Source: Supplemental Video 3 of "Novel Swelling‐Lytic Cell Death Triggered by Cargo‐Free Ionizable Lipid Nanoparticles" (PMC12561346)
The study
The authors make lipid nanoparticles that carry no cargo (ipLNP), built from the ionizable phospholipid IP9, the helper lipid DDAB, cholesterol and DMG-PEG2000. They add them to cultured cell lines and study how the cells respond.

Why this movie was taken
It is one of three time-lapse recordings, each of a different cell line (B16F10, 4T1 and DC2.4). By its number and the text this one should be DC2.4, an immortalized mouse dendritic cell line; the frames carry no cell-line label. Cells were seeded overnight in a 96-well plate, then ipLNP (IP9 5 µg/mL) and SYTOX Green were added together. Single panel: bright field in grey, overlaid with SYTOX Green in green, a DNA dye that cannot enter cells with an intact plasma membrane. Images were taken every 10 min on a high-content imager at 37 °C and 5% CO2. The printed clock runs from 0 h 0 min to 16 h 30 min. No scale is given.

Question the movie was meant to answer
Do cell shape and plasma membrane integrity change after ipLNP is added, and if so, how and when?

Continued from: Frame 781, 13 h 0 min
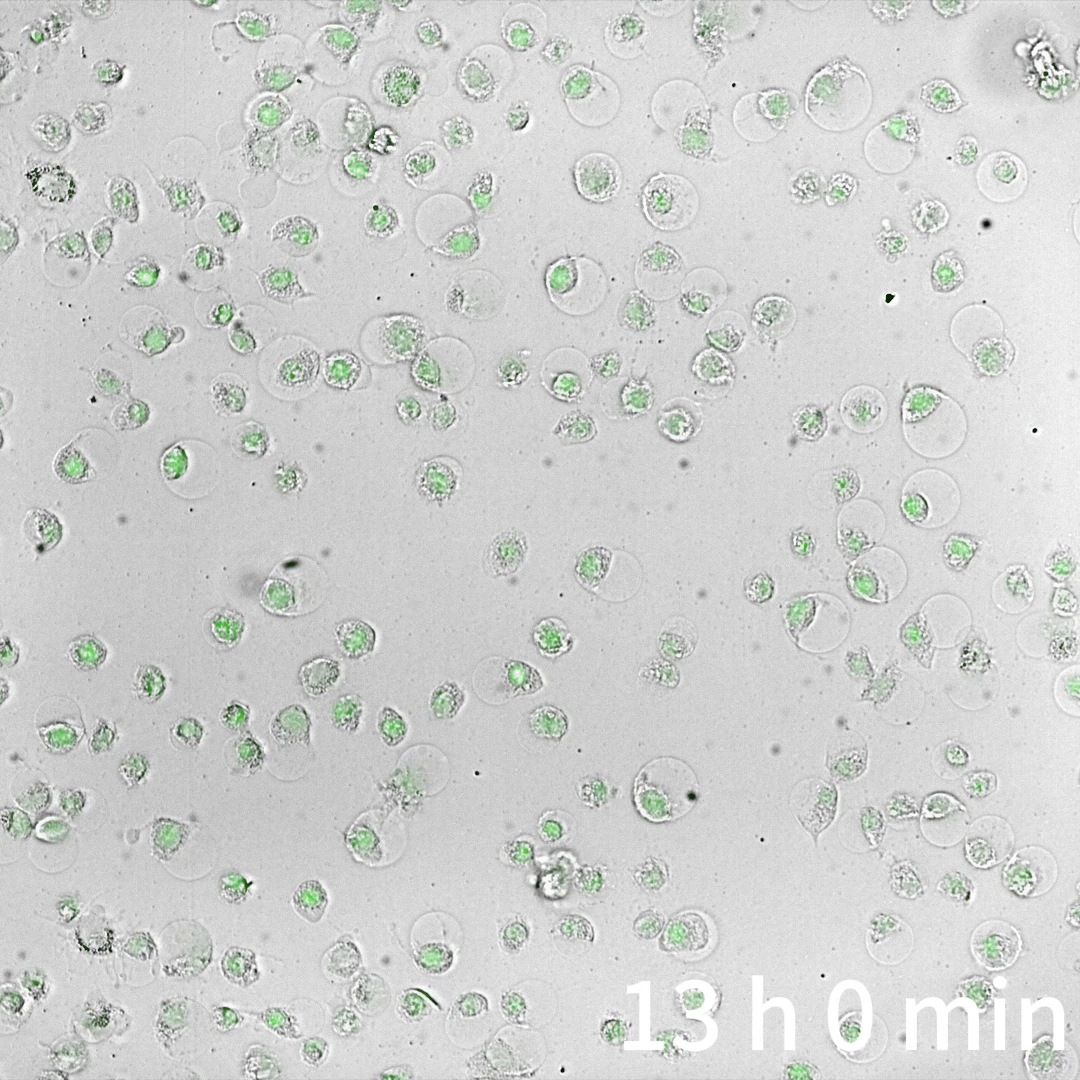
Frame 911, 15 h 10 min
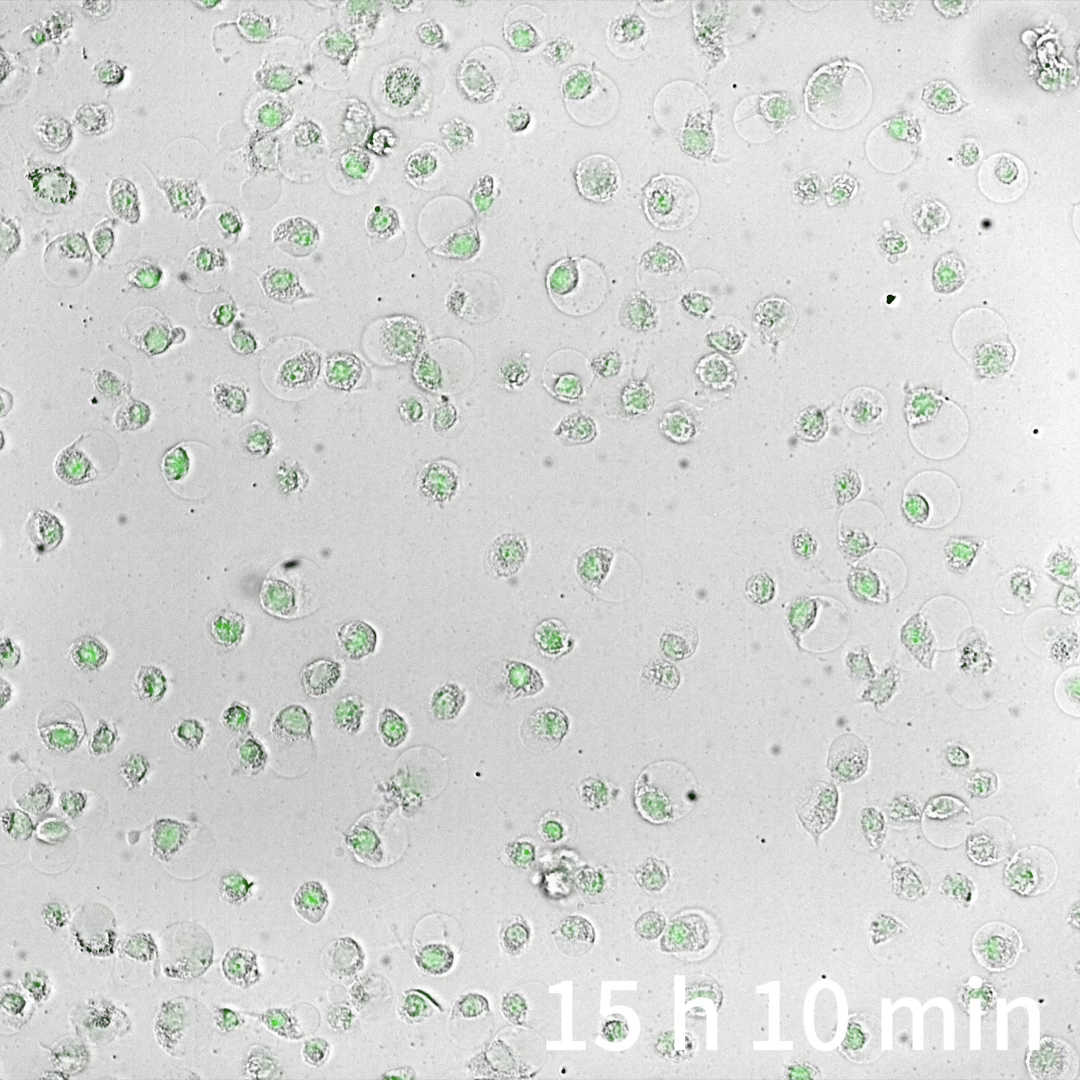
The response is nearly exhausted: most cells are already corpses, and what remains is slow decay. Most membrane balloons keep their outline through these two hours, and a few grow fainter, so bilayer can outlast the cell for hours once no living cortex supports or repairs it. No sudden bursting of a shell is clear, so the movie does not show here whether shells end by rupture or by slow thinning.

The stained nuclei are dimming. Their typical SYTOX signal falls by about 15% over this interval, continuing a decline that began around 8 h, and many look grainier. The loss is uneven, and at least one early-dying nucleus keeps nearly all its signal. DNA degradation or escape would explain that unevenness; dye bleaching and the brightening bright-field overlay could contribute.

A dark, beaded late cell near the edge of the field now carries a rounded clear balloon without clear nuclear stain, so swelling without detectable SYTOX continues among the last responders. The two former spindle cells remain pale and stain only faintly, if at all. No cell visibly respreads or recovers in this interval.

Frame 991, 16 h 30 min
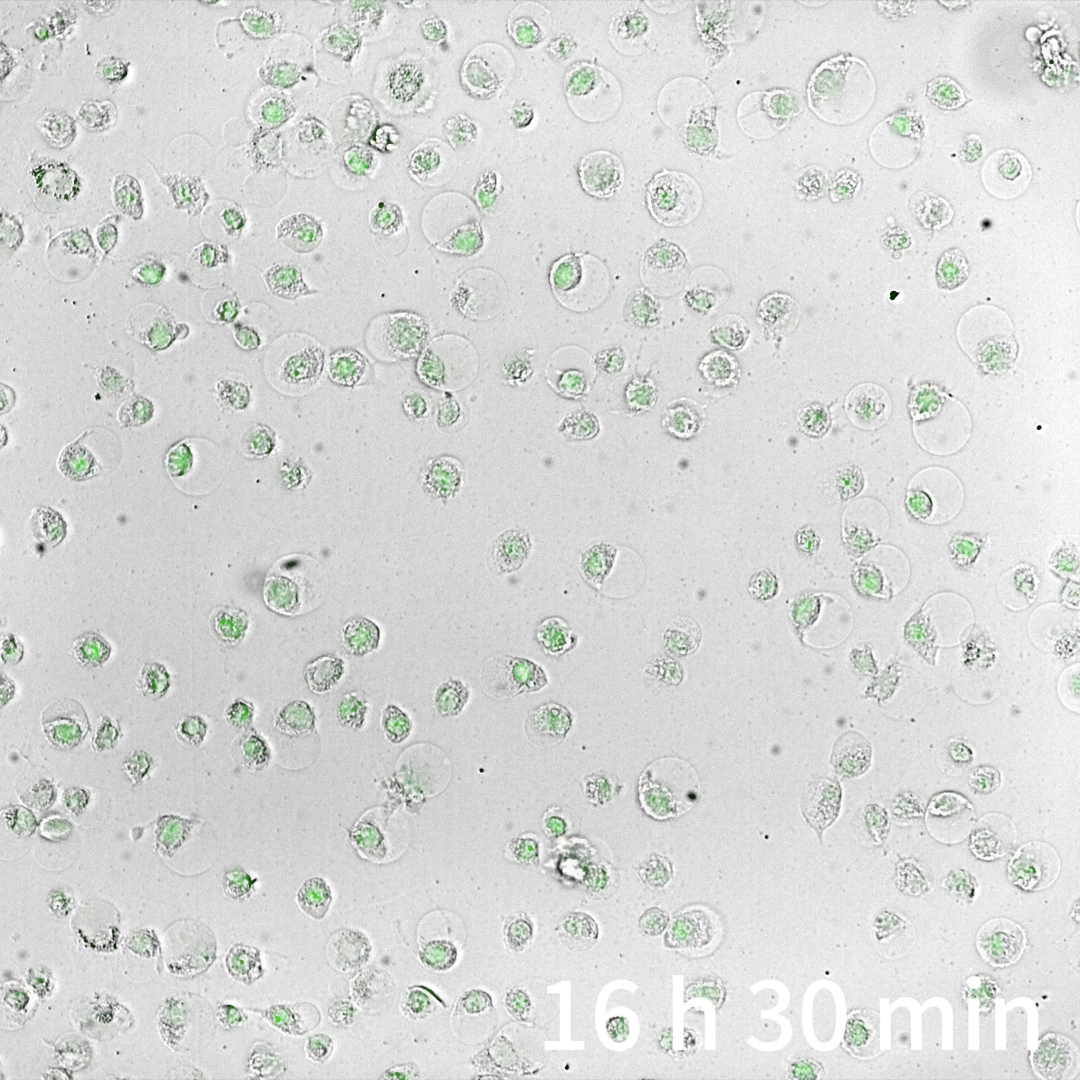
The population has reached its endpoint: almost every cell is a corpse, and over these 80 min most nuclei, residual bodies and membrane balloons stay essentially unchanged apart from a further slight loss of SYTOX signal. With no visible respreading or renewed movement, nothing suggests repair. The persistent balloons show that a lipid shell can hold its shape without a living cell inside, while chromatin stays in the attached remnant. The two former spindle cells remain pale and swollen with no clear SYTOX stain, so dye signal alone would undercount the dead.

The one clear change is in the refractile clump among the stained corpses, the remains of the vacuolated cell. It kept its lobed form and place through 16 h 10 min, then shifted and looked more compact at 16 h 20 min and 16 h 30 min. This cell had already contracted, ballooned and stained, so the change is more likely a loose corpse turning over than a new death.

Overall, the route varied. Many cells contracted, swelled and then let in dye, which fits regulated lytic death better than immediate lipid solubilization; others, including the first to fail, swelled directly. The movie does not identify the molecular executioner.

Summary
Cultured, probably DC2.4, cells hold their shape through adhesion and cortical actin, and their volume through an ion-tight plasma membrane. Both systems failed after ipLNP addition, usually shape first. At 0 h most cells were spread and SYTOX-negative. Edges retracted from about 20 min; from 40–50 min isolated cells, and after 1 h many, shrank into blebbing clusters, probably by actomyosin contraction. The first membranes failed without that step: a round cell ballooned by 1 h, and a flat cell ballooned at 1 h 10 min and stained at 1 h 20 min. By 2 h 10 min a minority were stained and by 4 h 20 min most. Individual cells often moved from spread to ballooned in about an hour or less, although commitment times differed by many hours: two spindle cells held out until 10 h 20 min. Contraction was not always final, since a few cells spread again before dying later. Ions and water probably entered through an early leak, lifting membrane off the cortex before detectable dye followed. From about 8 h stained nuclei slowly dimmed, and by 16 h 30 min almost every cell was a corpse. Regulated lytic death fits much of this, but no executioner is identified.

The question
Yes: both shape and membrane integrity change. Cells retract from about 20 min, contract and bleb from 40–50 min, balloon from 1 h and take up SYTOX from 1 h 20 min. About 70% of the nuclei that eventually stain have done so by 4 h 20 min and nearly all by 6 h 30 min, with stragglers later. The 0 h, 1 h 20 min, 2 h 10 min and 4 h 20 min frames show the main change; 5 h 20 min to 6 h 50 min and 10 h 20 min to 11 h 30 min show the order in single cells. The movie answers what happens and when clearly, but how only partly: it shows no untreated control, particle location or death-pathway marker. The recordings of the other two lines stay mostly unstained until about 6 h or later, so imaging alone probably does not kill this fast, though another line is not a true control.

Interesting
1. Some cells balloon long before they stain, and the two former spindle cells never stain clearly; two other late cells stained diffusely about an hour after paling. A leak might pass ions and water before dye, or their DNA may be dispersed or degraded. The observation is fairly sure, the cause is not. Dyes of different sizes, a cytosolic protein-release reporter, osmotic protectants and a permeant DNA stain would separate these.

2. A strongly vacuolated cell stayed attached until 6 h 30 min while its many vacuoles merged into a few large ones by about 3 h 20 min, which then slowly shrank; it contracted by 6 h 40 min. Swollen endosomes might sequester lipid, or simply mark sublethal damage. This is one cell, so confidence is low. Labelled ipLNP, endosomal markers, galectin reporters and bafilomycin could test it.

3. Some cells reversed their contraction: one shrunken by 2 h had spread again by 4 h and died at about 6 h 50 min, and one compacted at 6 h 30 min had flattened by 8 h 20 min and collapsed at 11 h 10 min. When final collapse came it took 10–30 min, suggesting a threshold that repair can delay. The reversals are clear in these cells, the reason speculative. Single-cell uptake tracked alongside caspase activity, with caspase inhibition or gasdermin E knockout, would test it.

